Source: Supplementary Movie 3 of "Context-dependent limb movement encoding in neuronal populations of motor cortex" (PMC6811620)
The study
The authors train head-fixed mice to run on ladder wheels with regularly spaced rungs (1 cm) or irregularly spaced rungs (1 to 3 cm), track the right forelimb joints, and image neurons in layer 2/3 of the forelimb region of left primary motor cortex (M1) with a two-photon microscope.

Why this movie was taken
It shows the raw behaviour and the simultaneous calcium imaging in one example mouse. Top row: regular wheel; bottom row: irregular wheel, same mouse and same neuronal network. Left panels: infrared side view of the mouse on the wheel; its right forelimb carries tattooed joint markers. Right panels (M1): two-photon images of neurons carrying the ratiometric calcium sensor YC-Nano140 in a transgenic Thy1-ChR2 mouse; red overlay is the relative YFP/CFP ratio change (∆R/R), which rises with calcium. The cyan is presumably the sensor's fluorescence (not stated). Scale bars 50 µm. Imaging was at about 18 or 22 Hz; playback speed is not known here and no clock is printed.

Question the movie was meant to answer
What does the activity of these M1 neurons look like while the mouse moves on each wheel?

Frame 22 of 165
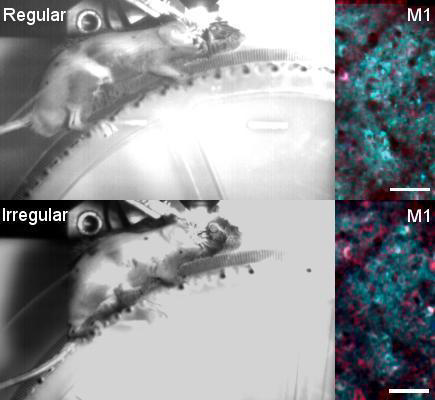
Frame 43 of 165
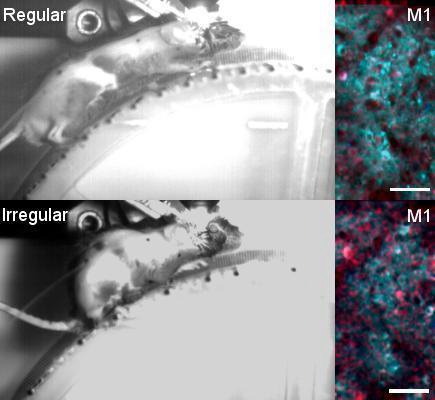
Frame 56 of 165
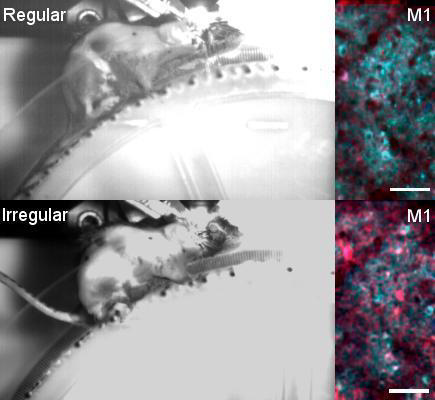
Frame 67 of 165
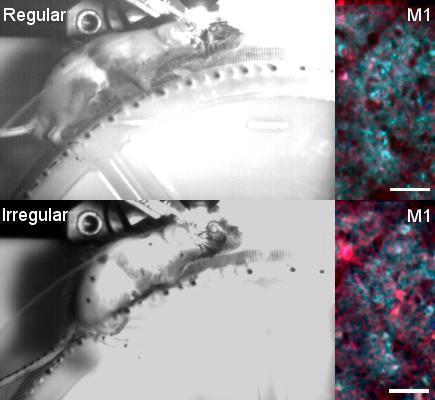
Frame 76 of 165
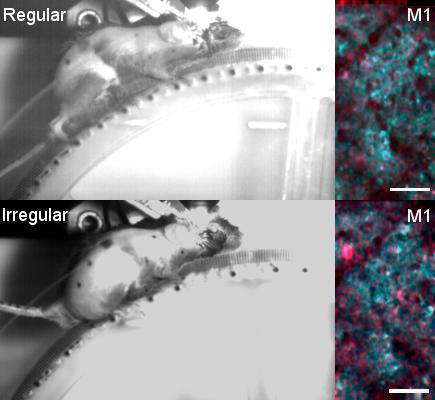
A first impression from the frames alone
Wheel rollbacks may be actively produced by the mouse rather than passive loss of ground. Frames: the head-fixed mouse stands on the flank of the wheel with its hindquarters downhill from the apex. Basic mechanics says weight on that flank should turn the rungs toward the tail, which is the direction counted as progress. The rollbacks go the other way, and around several of them the hindquarters are gathered and the back arched. Inference: the mouse may be flexing planted hind limbs, or braking and pulling, to bring its feet or a rung into a better position. The rollback would then be a corrective act, and M1 activity starting before it could belong to its command. Wheel imbalance or recoil remains possible.

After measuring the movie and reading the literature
Running wheel rolls backward as mouse gathers up
On both ladder wheels in this film the wheel sometimes rolls backward, by up to about 1.5 cm, and in the four largest cases the head-fixed mouse's hindquarters move toward its head at the same time; whether muscle, elastic recoil or the wheel drives this was not tested.

What cannot be tested comes first. 'Actively produced' needs muscle recordings, wheel torque and an unloaded wheel, and the film has none. What follows separates what is seen from what is guessed.

SEEN. A mouse clamped by the head stands on the rear flank of a ladder wheel, where its weight should carry the rungs toward its tail. Sometimes they go the other way. I tracked the rungs around the wheel. On the irregular wheel, 38 degrees of backward motion are mixed with 108 forward, with four rollbacks of 1.1 to 1.5 cm (48-56, 78-84, 130-137, 157-161). The regular wheel reverses three times, by less, and Supplementary Movie 1, the only other testable movie, shows two reversals.

The hindquarters come headward in 4 of 4 large rollbacks, but show no net change in the smaller 29-36 event, and 8 of 35 backward intervals lack headward motion. Overall rear-edge and wheel steps correlate (rho 0.53 against at most 0.37 for shifted controls). Because paws grip the rungs, this does not show which side leads.

INFERRED. Imbalance is a poor sole cause: the same stretch of wheel is crossed forward, at rest and backward; a second, evenly spaced wheel reverses; and the acceleration would need roughly 6 to 16 g at the rim if the film runs at 18-22 frames per second. But balance was never measured, and all irregular rollbacks fall within half a turn.

Muscle or spring is open. Two of four large events start near maximal stretch, as recoil predicts. One of four (78-84) starts after a pause at average posture and ends near the film's most flexed posture, which fits active flexion. The fourth has no measurable start. Rollback size followed neither stretch nor the preceding push. A body-driven rollback is likely; active muscle is about even; a purposeful correction is a guess. The reader's gathered posture fits the end of two events.

An M1 command is not supported: red rises at 1 of 4 large onsets, and the later rise goes with a forward burst.

IN PRINT. Fig. 1b and Supplementary Fig. 8 plot negative running speeds; the text I read does not discuss them. Several figures remain unopened. Backward running and backward forces in head-fixed mice are known. What is left is a small posture-linked detail in one mouse.

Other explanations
1. Passive elastic recoil of a stretched trunk and limbs against the head post. For: 130-137 and 157-161 (2 of 4) begin at the 5th and 2nd percentile of flexion after forward bursts. Against: 78-84 begins after rest at average posture; 48-56 is slow and sustained; size did not track stretch. As the whole account about 25%; as a contributor likely.
2. Static wheel imbalance. For: balance was never tested, and all irregular-wheel rollbacks lie within less than half a turn, so one sign of torque could serve all. Against: forward motion and rest at the same angles, reversals on the regular wheel, and force size. A simulation with assumed spacing weights gives about 2-4 rungs' worth of imbalance; it is illustrative only. About 15%.
3. Reaction to a swinging limb, tail or trunk. The tail swings down at 78-80 and an overextended hind limb is recovered at 133-137. Not separable here. About 15% as main cause.
4. Tracking or splice artefact: rejected for the irregular wheel; rungs visibly shift and the kymograph is continuous. Under 2%.
5. M1 command for the rollback: not supported, 1 of 4 large onsets, with a slow sensor and possible image movement. About 5%.

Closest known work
Nearest: PMC6811620 (source, opened), which plots negative running speeds on these same wheels without explanation in the text I read. Left as new: only the timing of reversals with hindquarter motion in one mouse. PMC12269160 (opened at passages): head-fixed mice run forward or backward on a treadmill with the forelimbs, and rhythmic backward running fails with striatum and motor cortex inactivated; same head fixation, but not spontaneous rollback of a ladder wheel. PMC7076082 (opened at passages): head-fixed mice exert forward and backward forces as they move and adjust posture, on a perch rather than a free wheel. PMC5902160 (opened at passages): head-fixed treadmill strides; nothing on reversal in the passages. PMC4687864 (not opened, abstract only): exercise wheel measuring vertical forces. Six searches found no paper explaining ladder-wheel rollback under a head-fixed mouse.

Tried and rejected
M1 red against wheel velocity, speed and backward speed, lags -10 to +10 frames: all correlations within about 0.15. Rollback size against stretch or preceding push: no relation, n=15 stops. Absolute rear-edge position against wheel step: rho 0.01. Rear-edge tracker failed on 35 frames, including 45-49 and 142-153; these were masked, which removes the start of the first large event. Regular wheel's 5-deg period can alias fast frames, so spokes and a smoothness path were used; the slow reversals are visible directly in the kymograph, fast speeds are less certain.

